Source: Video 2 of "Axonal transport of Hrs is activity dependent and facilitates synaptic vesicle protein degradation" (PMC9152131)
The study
The authors use live imaging of cultured rat hippocampal neurons (from E18 embryos) to study how Hrs, an ESCRT-0 protein that sorts membrane proteins for degradation, behaves in axons, and whether neuronal firing affects it.

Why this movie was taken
It is the drug-treated member of a pair; the other movie shows the control (DMSO) condition. Neurons at 13-15 days in vitro were grown in microfluidic chambers that separate axons from cell bodies, and were lentivirally transduced to express RFP-Hrs. This axon was filmed after 2 h in bicuculline (GABA receptor antagonist) plus 4-aminopyridine (potassium channel blocker), used to increase action potential firing. Single greyscale panel: bright signal is RFP-Hrs. The soma is to the right, so leftward is away from the cell body. Time-lapse epifluorescence, 40x objective, one frame every 5 s, 50 frames; the printed clock runs from 0 to 245 s. No scale bar is visible in the first and last frames.

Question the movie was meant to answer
How do RFP-Hrs puncta in the axon behave over about 4 min after 2 h of this treatment: do they move, and if so which ones and in which direction?

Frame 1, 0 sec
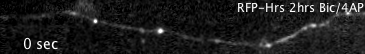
This axon carries Hrs, the ESCRT-0 protein that starts the sorting of worn or surplus membrane proteins for degradation. From other work, Hrs cycles between the cytosol and early endosomes, where its FYVE domain binds PI3P and it gathers ubiquitinated cargo, including synaptic vesicle proteins, before later ESCRTs bud that cargo into multivesicular bodies. Axonal microtubules point their plus ends away from the soma, so kinesins can carry Hrs-bearing vesicles outward to boutons, while dynein brings endosomes back toward the soma, where most degradative lysosomes lie. Bicuculline removes inhibition and 4-aminopyridine slows repolarization, so the network should have been firing hard for 2 h; the movie asks whether Hrs carriers then move, and which way.

At the start, RFP-Hrs is split between a faint continuous signal along the shaft, probably cytosolic protein, and discrete puncta, probably Hrs concentrated on endosomes or transport vesicles. Two compact, bright puncta sit in the distal half, with dimmer spots between and beyond them; the proximal stretch has several weaker accumulations and a brighter shaft. Some may be boutons or varicosities holding more cytosol, and overexpression could enlarge others. One frame cannot separate moving carriers from parked ones, nor show what the drugs changed.

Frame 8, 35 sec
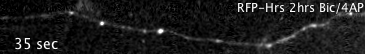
The distal bright Hrs punctum makes a short run toward the soma and then stalls, which suggests a motor-driven carrier rather than a fixed bouton. It creeps at first, covers most of its distance between about 10 and 20 s, then holds nearly still through 35 s, ending only one to two of its own widths closer to the cell body. Dynein probably pulls this endosome, and the stall could reflect motor detachment, opposing kinesin or tethering.

The brighter neighbour on its somal side and the main proximal accumulations stay put, so drift of the whole axon does not explain the run. These may be docked endosomes or cytosol-filled varicosities. A faint spot just distal to that neighbour edges slightly somaward, while signal at the bend beyond the mobile punctum becomes more compact and shifts slightly away from the soma; both changes are too small to call transport with confidence. So far, the one clear move is retrograde, and its link to firing needs the control.

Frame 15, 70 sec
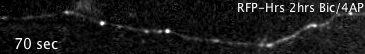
The brighter, previously parked Hrs punctum now releases a mobile carrier toward the soma. It holds until about 45 s, stretches along the axon at 50 s, and by 60 s a compact bright spot has moved somaward, leaving a dimmer one near the old site. The carrier then only creeps, ending about one and a half of its widths from its start. Dynein probably pulled it free. The remnant could be a second endosome previously unresolved beside it, a piece left by fission, or Hrs held in a varicosity; its dimness means most of the signal left with the carrier. The choice between docked endosome and varicosity was therefore too simple for this spot.

The distal punctum that ran earlier stays stalled, so carriers here alternate between pauses and short runs. At the bend beyond it, a dimmer spot shifts about its own width away from the soma, mainly between 50 and 65 s, possibly by kinesin. A faint spot on the somal side of the stalled punctum also begins to drift outward.

Nearer the soma, a small Hrs spot just distal to one of the main proximal accumulations moves somaward by about its own width at 45 to 55 s and becomes a shoulder of it. That accumulation is therefore at least two structures; the other stays put.

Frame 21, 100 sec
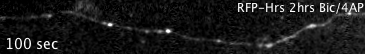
The axon is now moving Hrs carriers in both directions at once. At the distal bend, the spot that had only crept outward holds until about 85 s, then runs away from the soma by roughly four of its own widths in 10 s and pauses by 95 to 100 s. This supports the earlier suggestion of kinesin-driven transport. Most of its signal leaves the bend, so the bend is unlikely to be just a varicosity filled with cytosolic Hrs.

The bright distal punctum ends its long stall at nearly the same time, creeping somaward from 85 s and moving a little over one width between 95 and 100 s, probably pulled by dynein. In that step it loses about a quarter of its signal, and a dimmer spot appears just where it had been. The punctum has probably divided, or two endosomes that sat together have separated. The faint spot that was drifting outward toward it reaches its somal side by 95 s and is no longer distinct at 100 s. It may have passed on a separate microtubule and joined the spot left behind, or merged with the bright carrier; at 5 s intervals these look alike.

The carrier released earlier stays parked and the proximal accumulations stay close to their places, so motors seem to engage each carrier individually.

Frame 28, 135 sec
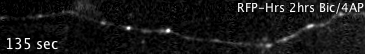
The distal Hrs carrier is now making its longest trip toward the soma and stays compact and bright, so the Hrs it kept probably remains on one endosome as dynein hauls it. It runs until 105 s, creeps through 125 s, then speeds up again, covering about five of its own widths in all. These changes of pace fit small motor teams that repeatedly detach, or that pull against kinesin or a crowded axon.

The dimmer spot on its distal side separates clearly and edges outward by less than its own width. It is brighter than the faint spot that had been approaching before the carrier left, so that spot alone does not explain it. Signal left behind by the carrier, perhaps joined by the passing spot, fits better.

Outward traffic continues. The carrier beyond the bend slows after about 110 s, and near the proximal end another spot moves about two widths away from the soma, mainly between 110 and 125 s. The composite proximal accumulation also changes shape: its signal shifts slightly outward, and at 120 s a small spot lies distal to it for one frame, possibly a departing carrier, though too brief to follow. The other bright distal punctum and the remaining main accumulation stay parked.

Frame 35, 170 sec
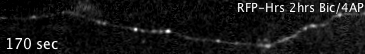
Hrs carriers keep moving both ways, and structures that looked single now come apart. The distal bright carrier continues somaward by about two of its widths, pausing from 140 to 150 s and advancing mainly between 150 and 165 s, still compact. Dynein again seems to work in bursts. A faint spot on its somal side first edges somaward, then appears closer to the carrier from 160 s; this could be one carrier reversing or two different ones.

Farther out, the carrier beyond the bend ends its slowdown with a jump of about two widths away from the soma by 140 s, then stops, as expected for intermittent kinesin pulling, and is edging back by 170 s. In mid-axon, a faint Hrs spot enters from the somal side of the weaker parked punctum and moves outward toward it between about 160 and 170 s, which also fits kinesin.

The dim spot left distal to the bright carrier becomes a doublet by 160 s, and the remnant beside the bright neighbour also shows two spots by 170 s. The composite proximal accumulation resolves into two again from about 145 s, with the smaller member close to where the small spot sat before it joined. Fission or separation of clustered endosomes would fit the distal cases; in the proximal one, two structures drew together and parted, so it is probably not simply a cytosol-filled varicosity.

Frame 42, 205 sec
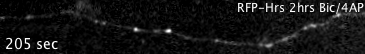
The axon's far distal Hrs carrier reverses direction, suggesting that kinesin and dynein both act on one endosome or transport vesicle. The spot parked beyond the bend edges somaward until about 185 s, by less than its own width. By 190 s it has turned back, and it creeps outward through 205 s, by about one and a half to two widths in all. A shift in the balance between attached motors could do this without new cargo.

The bright retrograde carrier now stalls about eight of its own widths short of its bright neighbour, with no contact or fusion. Faint spots between them become fewer and less distinct by 190 s; whether they moved, clustered or lost Hrs is unclear. The distal doublet separates slightly further, as its outer member edges outward.

The faint spot coming outward through mid-axon covers another two widths by 175 s, then slows to a creep, still on the somal side of the weaker punctum and approaching it through 205 s. Kinesin probably brought it in and then largely disengaged. The punctum itself is dimmer from 175 s, but the spot was already approaching before that, so it is not a piece that left the punctum toward the soma. The main proximal accumulations remain parked.

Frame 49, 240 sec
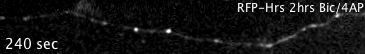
The axon's brightest Hrs carriers are now parked: the one that ran toward the soma and its bright neighbour both hold position and stay compact through 240 s, still about eight punctum-widths apart. Because both had moved before, this is probably a long pause, through motor detachment, balanced kinesin and dynein, or tethering. A faint spot appears on the somal side of the distal one at 210 to 215 s and is gone by 220 s, too briefly to call budding.

The outward-moving mid-axon spot reaches the weaker parked punctum. It closes in slowly until 215 s, and at 220 s only one, brighter spot is visible at the punctum's site, where it stays through 240 s. The carrier has probably stopped at a place where Hrs is already held, such as a bouton or a docked endosome; parking side by side and fusing would look the same.

Slow outward movement continues farther out. The far distal carrier holds until 220 s, then shifts about half its width away from the soma by 230 s. The outer doublet member creeps outward while its partner stays, which supports two separable structures. The main proximal accumulations remain parked.

Over these four minutes, Hrs carriers moved intermittently both ways, with the longest bright-carrier trip retrograde. Whether firing promotes this requires the DMSO axons.

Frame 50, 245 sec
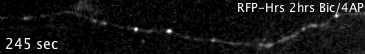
The axon ends the movie much as it was 5 s earlier, with its two brightest Hrs carriers still parked and well apart. Since both had run toward the soma before, this is more likely a pause on the microtubules than permanent docking, but the movie stops before either restarts.

The clearest change is in mid-axon, where the weaker Hrs punctum now lies a little under one of its own widths farther from the soma. A short kinesin-driven step could explain this, but the same punctum made a similar outward shift at about 65 s and was back within 10 s, so a wobble within a confined site is as likely. The main proximal accumulations hold their places without a clear change in this last step. They and the shaft around them have dimmed gradually by about a third since the start, which bleaching or a slow focus change could produce, so I would not call it Hrs leaving the membrane.

The system therefore still favours brief bursts of movement between long pauses, with neighbouring carriers behaving independently. Whether 2 h of heightened firing produced this mobility needs the DMSO comparison across many axons.

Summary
Hrs, which sorts membrane proteins for degradation, is split in this axon between a faint shaft pool, probably cytosolic, and puncta, probably endosomes or transport vesicles. The carriers alternate short runs with long pauses, as expected if kinesin and dynein engage each one intermittently. The bright distal carrier ran toward the soma by 20 s, stalled, then moved on in bursts from 85 to 165 s, about eleven of its own widths overall, before parking. As it left its stall at 95 to 100 s it lost about a quarter of its signal, and a dimmer spot stayed behind. Its bright neighbour released most of its signal somaward at 50 to 60 s, then stayed put. A dimmer carrier left the distal bend at 85 to 95 s and moved outward in steps, with one reversal before 190 s; its net trip was at least as long as the retrograde one. Another faint carrier moved outward through mid-axon from about 160 s and stopped at a parked punctum by 220 s. The spot left by the bright carrier became a doublet by 160 s. One main proximal accumulation stayed in place; the other gained a small neighbour at about 50 s and resolved into two again from 145 s.

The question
RFP-Hrs puncta do move, intermittently and in both directions. The bright distal punctum moves toward the soma (compare 0, 70, 135 and 205 s), and its bright neighbour makes one short somaward step by 70 s. The dimmer carrier at the bend moves away from the soma (70, 135 and 205 s), as do the mid-axon carrier (170, 175 and 215 s) and a spot near the proximal end. The main proximal accumulations stay nearly fixed. The movie answers clearly that puncta move and which way for these carriers, but only partly for fainter spots, whose identities are uncertain at 5 s intervals. It cannot show that firing caused the movement. In the paired control axon the bright puncta mostly stay parked, yet several faint ones still travel both ways, so Hrs movement as such does not need the drugs. Later work describes more bidirectional and outward Hrs transport with firing (PMC11871287); one axon per condition cannot test that.

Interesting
1. The bright carrier dims just as a spot appears where it had stalled, and that spot later splits, one member creeping outward. The carrier may have shed a fragment or parted from an endosome beside it, while the faint outward spot that met it passed through and parked at the same site. I am confident of the signal left behind, not of the passing. Faster two-colour imaging with synapsin and an endosome marker would test it.

2. The long retrograde run involves a bright carrier, while most outward movers are dimmer. Larger or more mature endosomes may favour dynein. With so few carriers this is tentative. Intensity against direction across many axons, with Rab5 and Rab7 labels, would test it.

3. An outward carrier stops where a punctum is already parked, which then looks brighter. This could be delivery of Hrs to a bouton, or two endosomes merely overlapping. I am fairly sure of the arrival, not of what happened there. A bouton marker, and photoconverting Hrs on the arriving carrier, would show whether Hrs is handed over.

